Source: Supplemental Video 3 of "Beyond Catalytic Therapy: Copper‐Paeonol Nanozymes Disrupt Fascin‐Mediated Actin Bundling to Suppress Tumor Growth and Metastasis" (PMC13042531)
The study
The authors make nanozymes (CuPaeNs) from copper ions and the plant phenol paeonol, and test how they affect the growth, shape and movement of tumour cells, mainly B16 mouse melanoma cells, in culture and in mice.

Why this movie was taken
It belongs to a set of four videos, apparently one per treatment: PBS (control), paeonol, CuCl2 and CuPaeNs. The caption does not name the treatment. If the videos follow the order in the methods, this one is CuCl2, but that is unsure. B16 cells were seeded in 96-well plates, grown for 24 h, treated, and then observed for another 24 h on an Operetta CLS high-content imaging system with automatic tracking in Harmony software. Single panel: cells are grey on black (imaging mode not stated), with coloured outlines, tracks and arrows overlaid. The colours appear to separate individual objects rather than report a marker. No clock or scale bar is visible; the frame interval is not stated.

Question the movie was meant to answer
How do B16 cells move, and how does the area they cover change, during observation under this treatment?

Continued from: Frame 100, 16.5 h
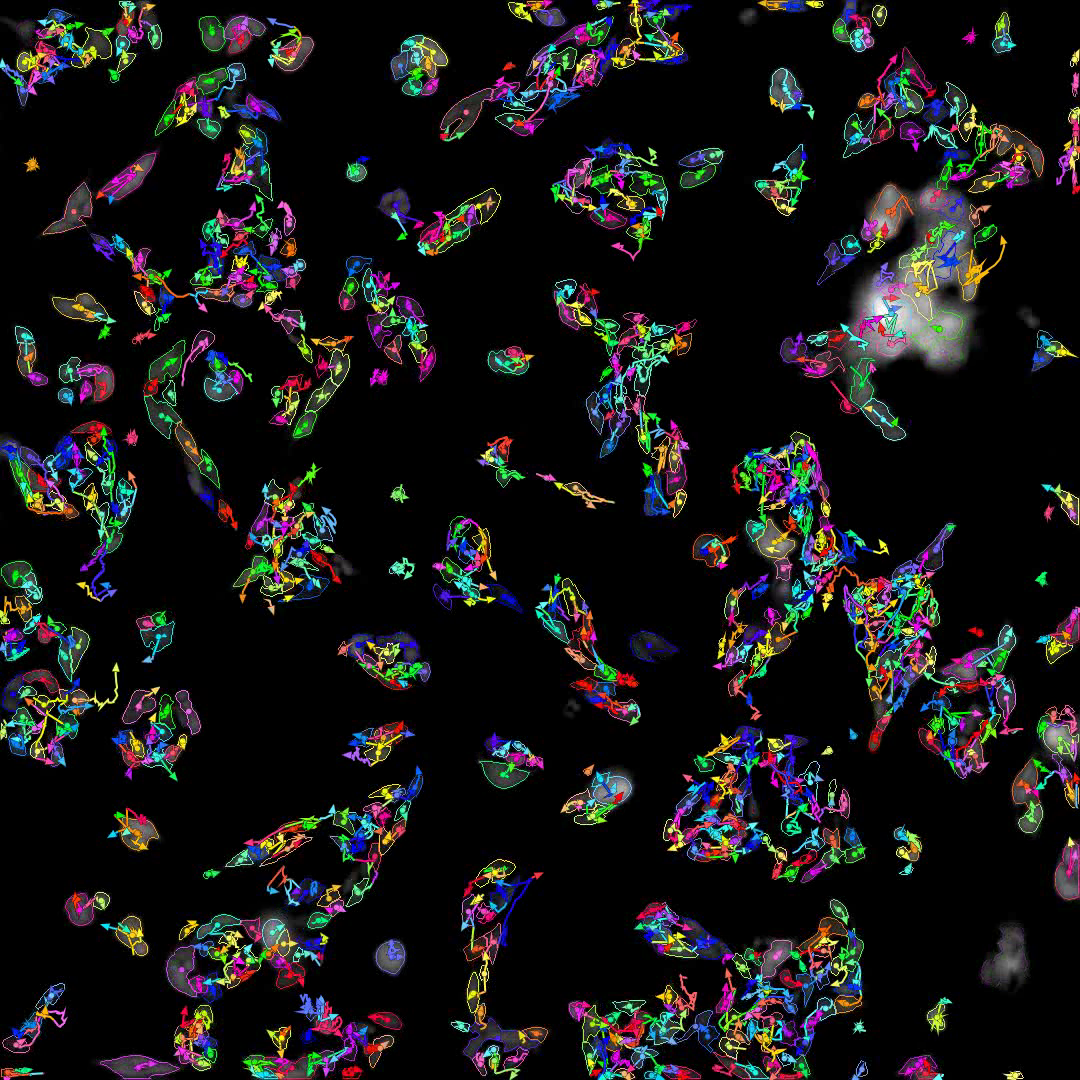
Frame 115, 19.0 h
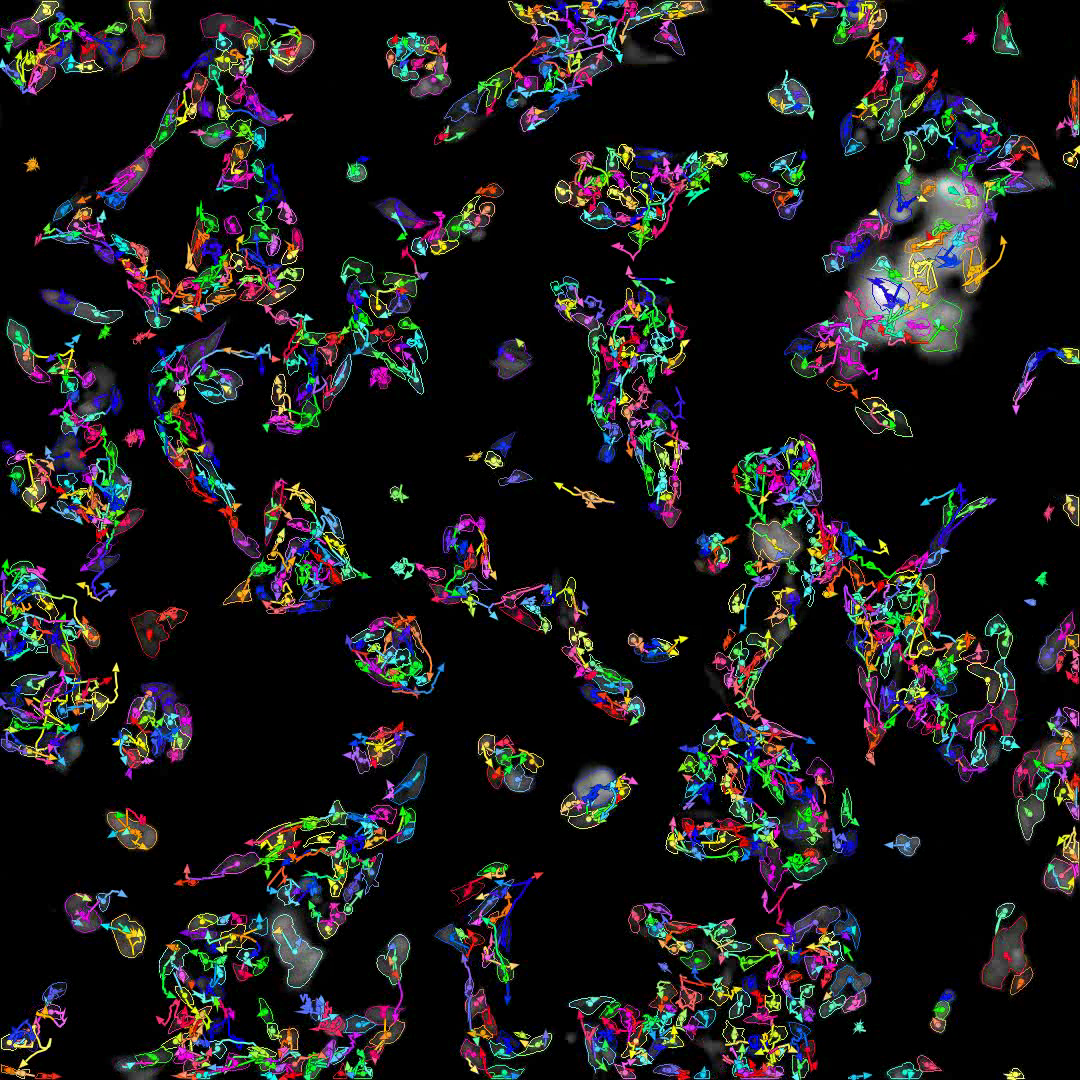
The melanoma cells are filling space by growth and extending their strands into a branched network with open gaps, so adhesion and traction still work at 19 h. Covered area rises from about 31% to 37% of the field. In the upper left, the link lost earlier is remade: from about 17.7 h, the spindle joins the group above and the triangular cell below, and cells now enclose a cell-free gap. The dense cluster beneath also reaches its neighbour across the gap to the right. Near the center, two short chains become bridged from about 17.7 h. Protrusions probably capture neighbours, and tension then holds the cells in line, while added daughter cells probably thicken the strands. Accumulating tracks exaggerate the crowding, but the cell-covered area rises even when the thin track lines are discounted.

Release continues too. The spindle below the large aggregate loses contact by about 17.7 h and shortens into a compact pair, while the aggregate itself barely moves. The ring at the lower right opens into an arc by 18.7 h.

A blurred body near the lower-right edge regains a defined, elongated outline from 17 h, probably by settling and respreading, which supports transient loosening over death. The bright rounded body beside the vertical chain, the one that crossed it at about 15 h, has stopped travelling but stays lumpy and out of focus, its fate unresolved.

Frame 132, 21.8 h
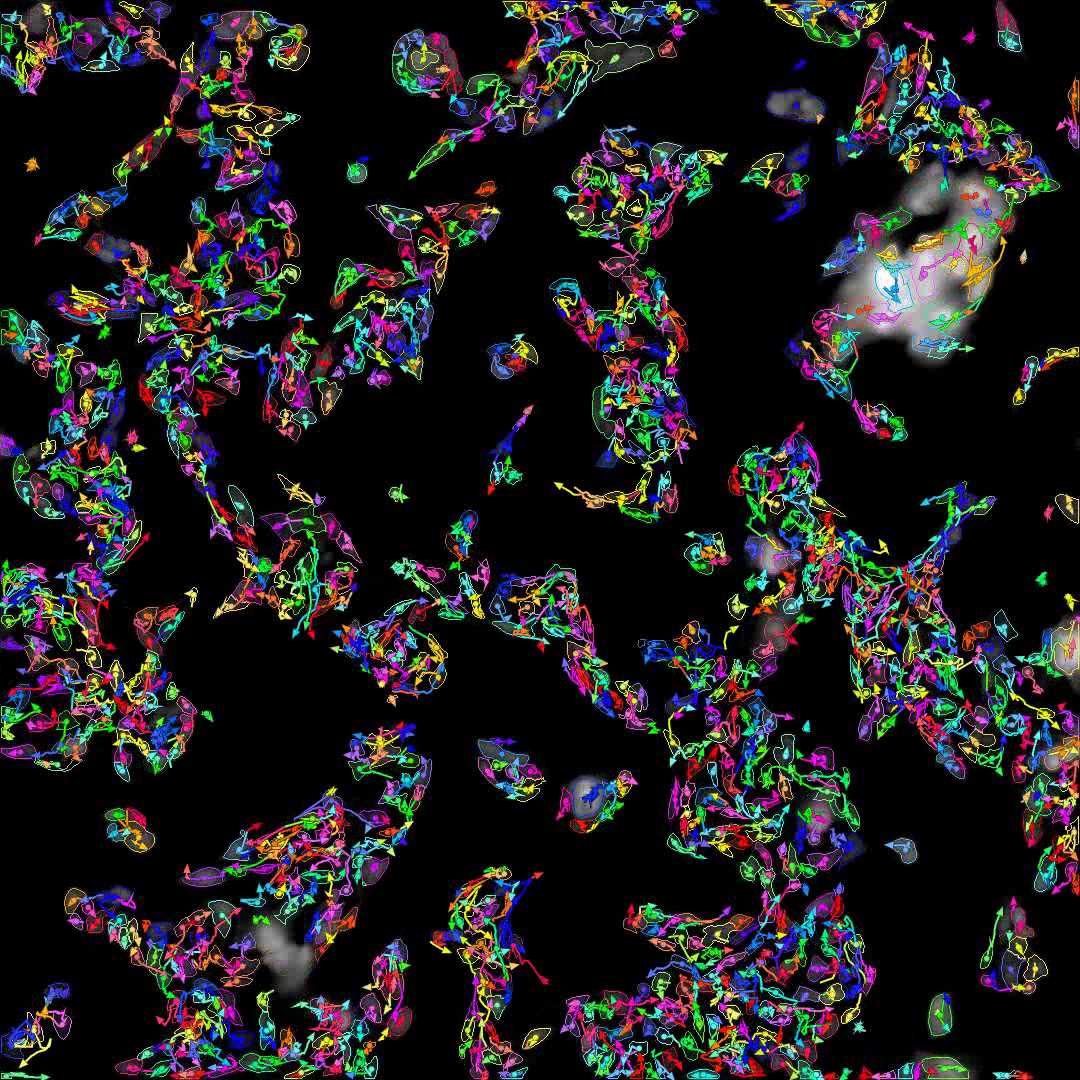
The melanoma cells are joining separate strands and clusters into larger groups while the population expands, so they remain adhesive, motile and probably proliferative nearly 22 h in. Covered area rises from about 37% to 44% of the field. By about 20.8 h, the left ring merges with the cluster beside it and the upper-left group meets the curved strand below; by 21.8 h, cells bridge the two central-upper clusters. Protrusions probably capture neighbours. Division probably widens the clusters, since B16 sublines double in about 17–24 h in other cultures (PMC3750233), but these crowded outlines cannot count daughters.

Reorganisation still includes release: the upper-left enclosure opens as its left link parts and cells gather below, probably by contraction. Near the large aggregate, the compact pair and cells at the aggregate's base reconnect by about 20.8 h, while its core reopens a central gap, showing continued remodelling without renewed bulk travel.

A bright, elongated, blurred body persists within the lower-left cluster while sharper cells pack around it, so it is probably a standing pile of loosely attached cells rather than a new injury. Another blurred body appears at the right edge by about 21 h; loosening, rounding or death could explain it, but most cells stay attached, so widespread toxicity remains unsupported.

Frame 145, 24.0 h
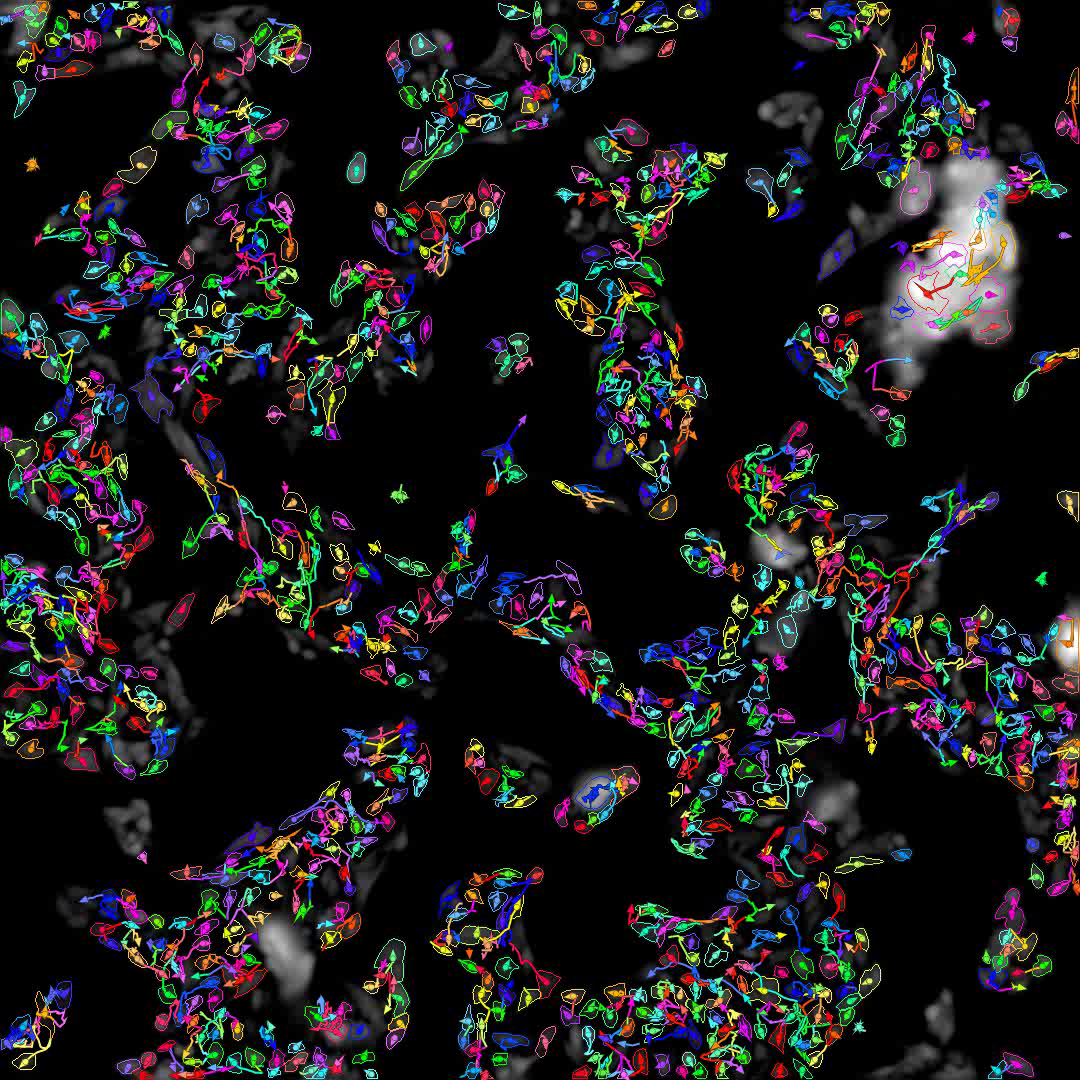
The large aggregate again moves as one connected mass. Between 22.5 and 23.0 h its core pulls away from the cells on its left and compacts toward its right-hand side, closing the central gap, then mostly settles. Cells left behind stay on the plastic, including a spindle at its former left edge and the group at its lower left. This abrupt shift resembles the one near 16 h and fits a poorly anchored core recoiling under actomyosin tension once left-hand contacts fail, though passive drift remains possible.

Elsewhere, the strand below the central column separates from it by about 23.0 h, so contacts are still being released, while most of the network holds its layout. Clusters keep widening, and the covered area reaches nearly half the field just before the end.

The sparse appearance at 24.0 h is mainly lost tracking in the last image: many cell bodies remain visible without outlines, so the final drop in measured area does not show death or retraction. Blurred bodies persist at the lower left and right edge, fate unresolved. Most cells end attached and the population is still expanding, which argues against growth arrest, but a smaller treatment effect on speed or spreading cannot be judged from this movie alone.

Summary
B16 cells grip the plastic, pull on one another, crawl and multiply. At 0 h they are sparse spindles, compact cells and short chains. By 6 h neighbours form linear strands, and a dim crescent-shaped cell crawls down the gap below the vertical chain until nearly 8 h. From about 8 h some cells round up, show paired round bodies and respread within about half an hour, probably dividing; an isolated spindle below the large aggregate becomes a cluster by 12–15 h. From 12 to 19 h widening strands and clusters join into a branched network with cell-free gaps, and by 24 h broad multicellular tracts fill much of the former space. Separately, the large aggregate shifts abruptly just before 16 h and again at 22.5–23 h, probably as a poorly anchored mass pulled by its remaining contacts.

Proliferation is the likely main cause of the expansion. Groups that met no neighbour grew about 1.8-fold between 3 and 15 h, close to the rise for the whole field. B16 sublines double in about 17–24 h in other cultures (PMC3750233). Spreading and migration may add to it. I see no population-wide rounding or detachment.

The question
The movie answers this partly. Most cells move locally, with short reversals and changing contacts; a few travel about two body lengths, and the aggregate shifts as a unit. Long tracks are unreliable because object identities are often swapped. The covered area stays near 15% of the field for 6 h, then rises to about 21% at 12 h, 27% at 15 h, 37% at 19 h and 47–49% just before the end, roughly threefold. Overlaid outlines inflate these values somewhat. Area per cell cannot be read, because outlines split or miss bodies. Real speeds are unavailable without a scale; frames are about 10 minutes apart if they span 24 h.

The companion videos help. Videos 1 and 4 expand about as much as this one (from 16–17% to 46–52%), whereas Video 2 reaches only 23%, with many cells remaining separate, bright and compact. So this treatment did not cause the growth arrest seen in one sibling movie. The treatments are not labelled, so I cannot say which is PBS, and one field per condition cannot exclude a modest effect.

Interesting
1. Clusters widen largely in place, leaving gaps between them. Daughters may stay near their parents because growth outpaces dispersal. I am confident in the pattern, moderately so in the cause. Nuclear labelling with lineage tracking, with and without a division blocker, would separate growth from aggregation.

2. The aggregate moves in two abrupt episodes while some edge cells stay attached. The first swing takes about 10 minutes, after a lobe touches a spindle below. This could be stored tension released when anchorage fails, or passive drift. The movement is clear; its cause is uncertain. Myosin inhibition, focal-adhesion imaging and z-stacks could distinguish them.

3. A broad, bright, blurred body leaves the vertical chain at 6.5–8 h, returns, passes across the chain at about 15 h and then stays beside it to the end. Such a long-lived, travelling body is unlikely to be a cell in ordinary mitosis. A loosely attached clump, a giant cell or dying cells riding over their neighbours would fit. Confidence in its continuity is moderate, because crowding obscures it at the chain. Z-stacks, a chromatin label and a membrane-integrity dye would test this.

